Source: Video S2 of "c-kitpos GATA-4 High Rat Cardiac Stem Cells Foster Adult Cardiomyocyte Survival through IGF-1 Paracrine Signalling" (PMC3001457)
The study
The authors isolate c-kit-positive cardiac stem cells from adult rat hearts, grow single-cell clones with high or low levels of the transcription factor GATA-4, and culture them with adult rat ventricular cardiomyocytes to test whether the clones affect the cardiomyocytes.

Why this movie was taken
It is the representative clip for co-culture with a GATA-4-high clone when the two cell types are kept apart. Cardiomyocytes are plated on the dish; the stem cells grow on a culture insert with 0.2 µm pores, which cells should not cross. A companion clip shows co-culture without the caption mentioning inserts. Single greyscale transmitted-light view, with no fluorescent marker, label, clock or scale bar. Culture day, frame interval and pixel size are not given for the clip; the cultures were examined over 7 to 21 days. The paper does not identify individual cells in the frames, so it is unsure what every cell type in view is.

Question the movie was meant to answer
What do adult cardiomyocytes look like and do in this culture without direct contact with the stem cells, and do any cells move or change shape during the clip?

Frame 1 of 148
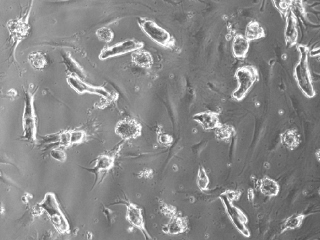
Adult ventricular cardiomyocytes are rod-shaped, largely non-dividing cells. In the heart, intercalated discs join them end to end and matrix anchors them, while Ca2+ released at each beat shortens their sarcomeres. Isolation removes those supports, and in culture adult rat myocytes commonly round up and die, or lose their rod form and spread. The GATA-4-high stem cells sit behind 0.2 µm pores, so whatever they contribute should arrive as soluble factors; the test is whether these alone alter myocyte survival, shape or movement.

The culture is already mixed in state. Several cells keep a thick, elongated body with a sharp refractile border, so they are probably surviving myocytes, though striations are not resolved. Some are bent or have blunt, blebbed ends, as the curved cell in the close-up does, suggesting partial loss of rod architecture. Rounded, granular cells are probably contracted or dying myocytes, with small debris around them. Other cells send out branched or spiky processes, which could be remodelling myocytes or non-myocytes. Very flat, faint cells lie between and beneath them, probably fibroblast-like cells carried over from the isolation, since the stem cells should stay on the insert. One still frame cannot show beating or migration.

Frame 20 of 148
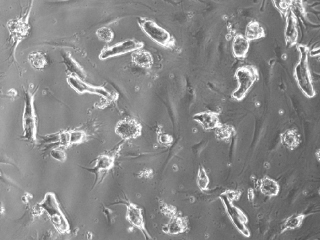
Some cells in this culture are alive and contracting, although none migrates, spreads or detaches. The flatter, elongated cell touching the bent one jerks along its axis by about 2% of its length at frame 1, again near frame 10, and again at frames 19 to 20, each time returning to rest. The curved cell is slightly shortened at frame 1 and relaxed by frame 2. At frame 20 the cross-bands of the fringed, probable remodelling myocyte shift sharply away from its spiky fringe while the fringe tips stay fixed.

A fast, reversible movement of the whole cell is what a myocyte twitch looks like: Ca2+ release engages the sarcomeres, then Ca2+ is pumped back. Adult rat ventricular myocytes usually stay quiescent unless paced, so these are probably spontaneous. A two-lobed granular cluster also jerks once, near frame 10, so a rounded, granular form does not mean a cell is dead. Other cells, including the straight, probable myocyte, stay still, and nothing here links the twitches to soluble stem-cell factors.

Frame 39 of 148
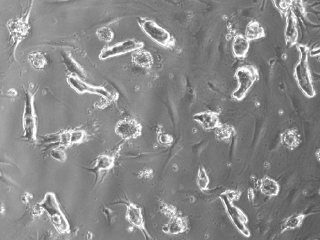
Single cells keep twitching on their own, while the culture as a whole neither migrates nor remodels. The flatter, elongated cell jerks again near frame 31, where the fringed, probable remodelling myocyte also pulls its cross-bands away from its spiky fringe and then lets them return. The curved cell shortens at frame 36, its blunt end moving toward its body by about 1% of its length, and is back at rest in the next frame. At frame 39 a spindle-shaped cell with long end processes shifts along its axis.

The curved and spindle-shaped cells move at different times, so no single pacemaker or pulse through the dish drives them all. Independent spontaneous Ca2+ release in each myocyte, or each cell firing its own action potentials, could explain this. The fringe tips of the two nearly meeting myocytes keep their reach, so contraction works against stable attachments; in cultured adult rat myocytes such extensions appear from about day three (PMC5161327). The straight and bent cells show no twitch of their own.

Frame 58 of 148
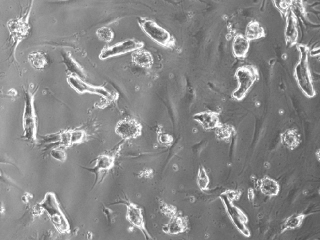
Isolated twitching continues, and at least five cells move briefly in this interval without any cell changing place or lasting shape. The spindle-shaped cell is still displaced at frame 41 and relaxes by frame 43. The flatter, elongated cell jerks near frames 44 and 54, the curved cell weakly at frame 48, and the fringed, probable myocyte at frame 48. At frame 56 the two-lobed granular cluster draws its lobes together by about 1% of its length, then largely relaxes by frame 58.

Contraction in that cluster is informative, because it means at least one myocyte there still has working Ca2+ release and sarcomeres despite its blebbed, rounded form. The large granular cell with the branched cell beside it behaves differently: neither twitches, and the beaded process reaching toward it shows at most a very small shift. The beading may record a process breaking up or being withdrawn, but it does not progress visibly here. The frame interval is unknown, so beat rates cannot be given.

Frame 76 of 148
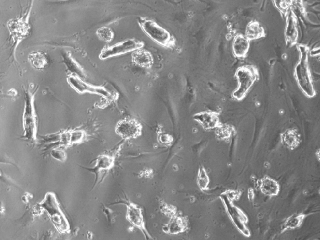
The flatter, elongated cell twitches three times in this interval, near frames 60, 65 and 70, and its pull reaches the bent, probable myocyte touching it. The near end of the bent cell stirs with it, but its narrowed middle and blebbed far end do not. The two cells are therefore mechanically linked at the contact, yet no contraction visibly passes into the bent cell. It may be unexcitable, dead, or not joined by gap junctions; the frames cannot tell which.

Other cells fire at other moments. The plump, elongated cell next to the straight one twitches at frame 61, the curved cell at frame 63, and the fringed, probable myocyte at frames 61 and 70, each relaxing afterward. The bend itself looks like a settled shape, since it neither tightens nor straightens. Each twitch is gone by the next distinct image or two, so they are brief relative to the sampling. With no comparison culture here, the activity cannot be attributed to the insert or to paracrine signals.

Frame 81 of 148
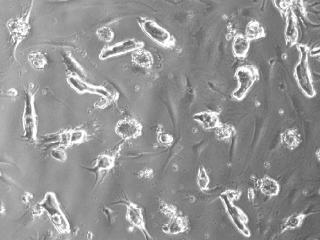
Two cells twitch within this short interval, so the culture is not simply quiescent. The curved cell shortens at frames 78 to 79 and has relaxed by frame 80, when the flatter, elongated cell beside the bent one jerks along its axis and is still displaced at frame 81. Neither leaves a lasting change of length or position, as expected if the sarcomeres re-extend once Ca2+ is taken back up.

The fringed, probable remodelling myocyte also shifts its cross-bands away from its spiky fringe at frame 78 by less than 1% of its length, with its fringe tips fixed, and returns by frame 80. The small oval cell beside it is not carried along. Because the curved and fringed cells moved together here but not in most earlier twitches, the coincidence is probably chance rather than coupling. Spontaneous firing shows that these cells are alive, but not whether soluble stem-cell factors keep them so.

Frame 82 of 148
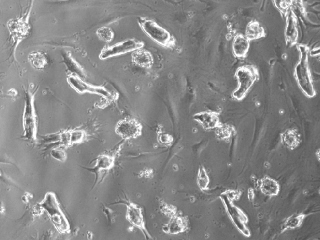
The flatter, elongated cell touching the bent one returns to its resting position in this single step, completing the twitch in progress at frame 81. Its whole visible length settles back without overshoot that can be resolved, so Ca2+ removal and sarcomere re-extension fit within about one image. The spindle-shaped cell may stir weakly at the same moment, but the movement is well below its earlier twitch.

The fine strand running from the small pointed cell to the blebbed end of another elongated, probable myocyte keeps its course. If it attaches to both, that myocyte is not contracting here. The flat, probable fibroblast-like cells show no new wrinkles or shifted edges, so the twitching cell does not visibly pull on the layer around it. A single step is too short to judge crawling or slow remodelling.

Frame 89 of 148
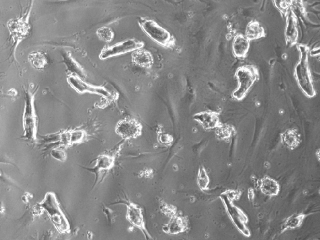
Three cells twitch in quick succession while the rest of the culture stays in place. The curved cell shortens at frames 85 to 86, with its blunt end pulled toward its body. The flatter, elongated cell beside the bent one stirs at frame 85 and jerks strongly at frame 87. The plump, elongated cell next to the straight one is caught in a twitch at frame 89, with its margin and one end displaced.

The fringed, probable remodelling myocyte moves the other way at frame 87: its cross-bands and blunt end sit slightly nearer the spiky fringe and return by frame 89. A brief lengthening could follow relaxation in a cell that is contracting every few frames, or one part of the cell could stretch while another shortens. Most of these movements do not coincide and stay within single cells, which fits spontaneous Ca2+ release or action potentials in each myocyte rather than a spreading wave. No cell crawls or detaches.

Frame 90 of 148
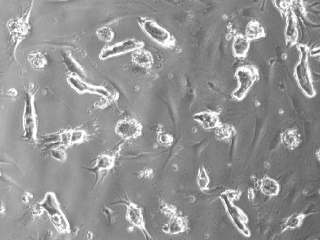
The plump, elongated cell next to the straight one relaxes in this single step, so the twitch seen at frame 89 is over by frame 90. Its displaced end and margin return to their earlier places, which means the shortening was elastic and reversible, not the start of hypercontracture. The flatter, elongated cell and the curved cell are also at rest.

The fringed, probable remodelling myocyte beside the small oval cell shows no clear shortening or lengthening here. The rounded, granular cells lying over the flat, probable fibroblast-like cells keep the same blebs, and the thin edges and folds of the layer beneath them stay in place, so no fresh traction is apparent. One step is too brief to judge crawling or spreading, and it adds nothing on whether soluble stem-cell factors act on the myocytes.

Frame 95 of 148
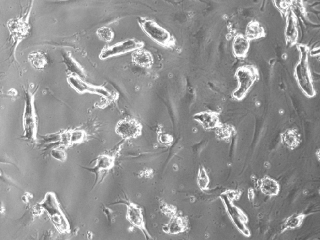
The flatter, elongated cell touching the bent one twitches again at frame 94 and is still displaced at frame 95, while most other cells stay still. This follows its jerk at frame 87, and earlier gaps ranged from about five to eleven frames, so it fires repeatedly but not with a steady beat. An irregular interval fits spontaneous Ca2+ release reaching threshold at variable times better than regular pacemaking, though neither Ca2+ nor voltage is measured.

The fringed, probable remodelling myocyte beside the small oval cell makes only small movements of its cross-bands, with the blunt end, fringe tips and oval cell keeping their places. The curved and plump elongated cells are relaxed throughout. Nothing crawls, spreads or detaches, so the only resolved movement is contraction within anchored cells, and its link to soluble stem-cell factors is untested.

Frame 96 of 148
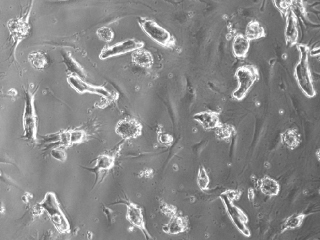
The fringed, probable remodelling myocyte beside the small oval cell twitches in this step. Its blunt end and nearest cross-band move away from the spiky fringe by about 1% of the cell's length, while the fringe tips and the oval cell hold their places. The body is therefore pulling within fixed outer attachments, which is what a contraction of its remaining sarcomeres would do. The movement resembles the larger twitch at frame 20.

The upright neighbour stirs slightly in the same step. The two often move together, so either the contracting cell tugs on it or excitation passes between them; these frames cannot separate the two. The flatter, elongated cell beside the bent one has meanwhile relaxed from its own twitch. A spontaneous Ca2+ release or action potential in the fringed cell could start this movement, and no stem-cell signal need be involved.

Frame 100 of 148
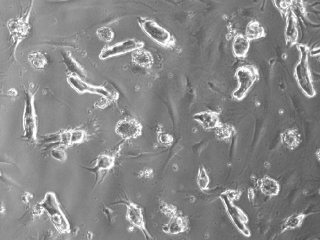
The fringed, probable remodelling myocyte beside the small oval cell has re-extended by frame 97, completing the twitch that began at frame 96. Its blunt end and cross-bands return toward the spiky fringe and settle there through frame 100. Together these frames show the full sequence expected of a myocyte: shortening as Ca2+ is released, then lengthening as Ca2+ is pumped back into the sarcoplasmic reticulum. The whole event lasts only about one distinct image, so its speed is not resolved.

The spiky fringes and the oval cell stay where they were, so the anchors survived the pull. The plump, elongated and spindle-shaped cells and the flatter cell beside the bent one are at rest in this interval, and the curved cell barely stirs. The twitch therefore did not spread across the culture. It establishes that this remodelled cell is alive and contractile, but not what sustains it.

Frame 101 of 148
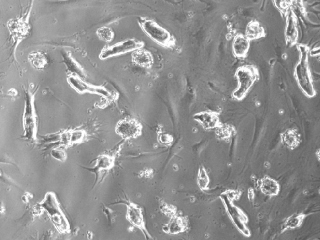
No clear twitch occurs in this single step, so the contracting cells are between events. The fringed, probable myocyte holds the re-extended position it reached at frame 97, and the flatter, curved and plump elongated cells keep their resting outlines. Rest between twitches is expected of cells with low diastolic Ca2+ and no regular pacing.

The flat, probable fibroblast-like cells show slightly crisper margins and folds, but this comes with a step in overall light level and no edge advances, so it is not new protrusion or tension. Active spreading would need actin-driven extension of a particular margin, and a new pull would gather folds toward its source; neither appears. The granular cells resting on this layer keep their blebs and positions, and the strand between the small pointed cell and the blebbed, elongated probable myocyte keeps its course. One step cannot reveal slow crawling or a response to soluble stem-cell factors.

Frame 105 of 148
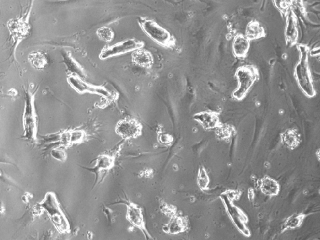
The fringed, probable remodelling myocyte beside the small oval cell makes another weak twitch at frame 104 and is still shortened at frame 105. Its blunt end and nearest cross-band sit slightly farther from the spiky fringe, which itself stays fixed. The movement is smaller than at frame 96, so the strength of its contractions varies, as it could if each Ca2+ release recruits a different share of the sarcomeres.

The branched cell nearby behaves differently. It keeps its tapered processes and the thin web between them, and it shows no twitch. In a crawling cell, actin would push such a web outward or contractile tension would draw it in, so this cell is probably anchored or changing too slowly to register. That suits either a remodelling myocyte at rest or a fibroblast-like cell, so its identity stays open. The other contracting cells are between twitches.

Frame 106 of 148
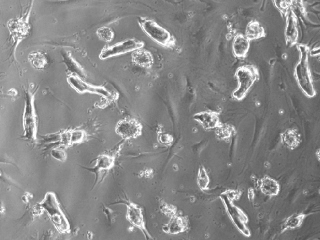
The fringed, probable remodelling myocyte re-extends in this step, ending the weak twitch seen at frames 104 and 105. Its blunt end and cross-band move back toward the spiky fringe, so this contraction too was reversible. The other cells seen twitching earlier are at rest, which again shows that each fires on its own.

The flat, probable fibroblast-like cells keep their long ridges in place beneath and between the granular cells. In such cells, ridges like these often reflect thicker regions or tensioned actin bundles; a change in pull would be expected to bend or shift them, so any tension in this layer appears steady. Their margins look softer only because the overall light level drops. The rounded, granular cells keep their blebbed rims, and the strand between the small pointed cell and the blebbed, elongated probable myocyte is not tugged. Slower effects of soluble stem-cell factors remain untested.

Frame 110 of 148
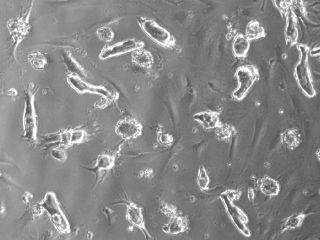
The spindle-shaped cell with long end processes makes the strongest twitch of this interval: at frames 109 and 110 its body is displaced along its axis by roughly 1 to 2% of its length, while the nearby granular cluster and background stay put. It last moved clearly at frames 39 to 41, so it fires rarely. Reversible jerks like this suggest a contractile myocyte that has spread and grown processes, rather than a fibroblast, although no marker confirms it.

The fringed, probable remodelling myocyte also shortens weakly at frame 107, its cross-bands shifting away from the spiky fringe, and has re-extended by frame 109. Its upright neighbour stirs at frame 107 too, as it did at frame 96. The branched cell's processes and its strand to the large granular cell show no twitch of their own. Independent timing again fits spontaneous activity in separate cells, and nothing here links it to soluble stem-cell factors.

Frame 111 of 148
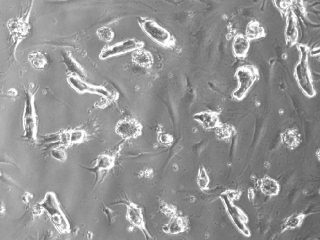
One twitch ends and another begins in this single step. The spindle-shaped cell returns to its resting position, completing the contraction seen at frame 110, while the fringed, probable remodelling myocyte shortens: its cross-bands shift away from the spiky fringe by nearly 1% of the cell's length, and the fringe stays fixed. The two cells are well separated and relax and contract in opposite phase here, so they are not being driven together.

Within the fringed cell the bands move while the blunt end hardly does, unlike at frame 96, when the end moved as well. Partial activation, with Ca2+ release reaching only part of the sarcomere array, could explain such varied patterns. The flat, probable fibroblast-like cells look crisper with a step in overall light level, but their ridges and margins stay put. The strand to the blebbed, elongated probable myocyte keeps its course, so no pull reaches it.

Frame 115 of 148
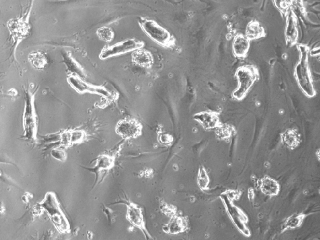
Several cells contract within these four frame steps. The fringed, probable myocyte has re-extended by frame 113, when the flatter, elongated cell beside the bent one jerks. The two-lobed granular cluster stirs at frames 113 and 114. At frames 114 and 115 the plump, elongated cell next to the straight one makes its clearest twitch so far, its ends drawing together by about 1% of its length.

The bent, probable myocyte keeps its narrowed middle and blebbed end, and the fine strand from that end toward the large granular cell keeps its course and beads, so the neighbouring twitches put no visible force along it. The straight, probable myocyte pressed against another granular cell also holds its length, although the plump cell beside it is contracting. Similar elongated cells thus differ in activity within the same medium, perhaps through different injury, Ca2+ load or excitability. The frames do not show whether the still ones are resting or dead.

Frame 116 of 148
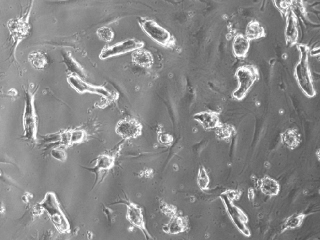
The plump, elongated cell next to the straight one is caught partway through relaxation: at frame 116 its ends have moved back toward their resting places but it remains slightly shortened compared with rest. Most other twitches vanish within one distinct image, so this is a rare glimpse of the re-extension phase, when Ca2+ is pumped back into the sarcoplasmic reticulum and the sarcomeres lengthen. Either this cell relaxes more slowly, or the image happened to fall at the right moment.

The granular cluster has settled, and the fringed, probable myocyte stays re-extended. The flat, probable fibroblast-like cells keep their long ridges and curved margins, and the strand from the small pointed cell to the blebbed, elongated probable myocyte is not tugged. Fine texture across the flat layer changes with a drop in overall light level, not with any cell movement. Slower effects of soluble stem-cell factors remain untested.

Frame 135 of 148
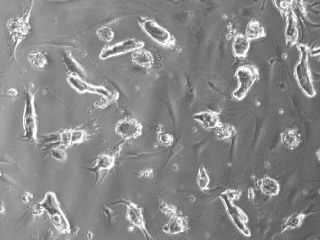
Spontaneous twitching continues through this longer interval, still confined to single cells. The flatter, elongated cell touching the bent one jerks at frame 123. The plump, elongated cell and the fringed, probable remodelling myocyte both twitch at frame 126; the two lie far apart and rarely coincide, so this is probably chance. The curved cell stirs only weakly at frame 119. At frame 135 the two-lobed granular cluster is itself caught contracting, its lobes drawn slightly together.

The cluster's repeated contractions strengthen the case that it contains a living myocyte despite its blebbed, granular surface. The tiny spikes along the side of the flatter cell neither lengthen nor withdraw, so they are more likely stable attachments or retraction remnants than exploring filopodia. The bent cell keeps its narrowed middle, and the two fringed myocytes keep their nearly meeting ends. No cell crawls, spreads or detaches, so the twitching does not shift the cells' anchorage.

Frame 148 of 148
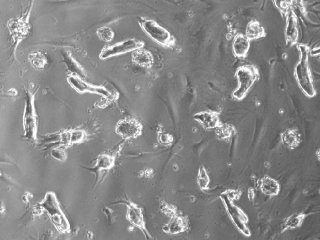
The culture ends the clip as it began, with scattered cells twitching in place and none migrating. The flatter, elongated cell beside the bent one jerks at frame 140 and more weakly at frame 143, the curved cell shortens at frame 142, and the plump, elongated cell is in a twitch at frames 147 and 148. The granular cluster has relaxed from its contraction at frame 135. The straight, probable myocyte and the granular cell against it remain still, as do the bent cell's far end and its beaded strand.

Over the whole clip the cell bodies keep their places and lasting forms, so their shapes were probably set by survival, remodelling and injury before filming. The one slow change is slight: the beaded process between the branched and large granular cells drifts sideways by about 1% of that granular cell's width, while the cells themselves do not. Without direct stem-cell contact, some myocytes therefore still contract spontaneously. Whether soluble factors preserved them would need a culture without stem cells for comparison.

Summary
Adult ventricular myocytes shorten when Ca2+ release engages their sarcomeres, and re-extend as Ca2+ is pumped back. In culture, adult rat myocytes commonly lose their rod form, round down, and later put out processes and rebuild sarcomeres (PMC5161327). Here the GATA-4-high stem cells should stay behind 0.2 µm pores, so only soluble factors should reach the myocytes.

At frame 1 the culture holds elongated, bent and fringed probable myocytes, rounded granular cells, and flat, probably fibroblast-like cells. Through frame 148 none crawls, spreads, rounds up or detaches.

Within that fixed layout at least six cells or clusters twitch, each moving by roughly 1 to 2% of its length and returning within about one or two images. The flatter, elongated cell touching the bent one fires most clearly and often (for example frames 10, 20, 31, 54, 60, 70, 87, 123 and 140). The curved cell twitches at frames 36, 63, 78, 85 and 142, the plump elongated cell at 61, 89, 114, 126 and 147, the spindle-shaped cell at 39 to 41 and 109, and the two-lobed granular cluster at 10, 56 and 135. The fringed, probable remodelling myocyte moves every few frames, most clearly at 20, 70, 96 and 111. Timing is irregular and mostly independent between cells. Other elongated cells, including the straight one, never visibly contract.

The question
The movie answers most of it. Without direct stem-cell contact, some cells stay elongated and others are bent, fringed or rounded, and none migrates or lastingly changes shape (frames 1, 81, 148). Several do change shape briefly: they contract and relax in place, which identifies them as probably living myocytes. In the companion co-culture clip, one cell beats about every six frames, more regularly than any clear twitching cell here, and many others there are also still. One field of each, with unknown frame intervals, cannot show that contact matters. Many files' frames are repeats, so true beat rates and speeds are not resolved. Without markers or a stem-cell-free control, and with fibroblast-like cells in the dish that could also release factors, the movie cannot show that soluble stem-cell factors sustain the twitching.

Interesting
1. The twitching cells fire irregularly and mostly out of step. Spontaneous Ca2+ release in each cell could do this, as could weak pacemaking in remodelled myocytes. I am confident of the twitches, but not of the cause. Fast Ca2+ and voltage imaging, with blockers of ryanodine receptors or pacemaker current, would separate these.

2. Form does not predict activity: a rounded, granular cluster contracts (frames 10, 56, 135) while the straight, probable myocyte stays still throughout. The contrast is clear, but still cells may be resting or dead. Pacing the culture, then adding viability dyes, would tell which.

3. Contact may carry force without spreading contraction. When the flatter cell jerks, the near end of the bent cell moves but its far end does not, and the fringed myocyte and its upright neighbour often stir in the same image (for example frames 70, 96 and 107). A mechanical tug seems likely for the first pair; for the second, a tug or gap-junction coupling is possible. Ca2+ imaging of both cells and connexin 43 staining would test this.

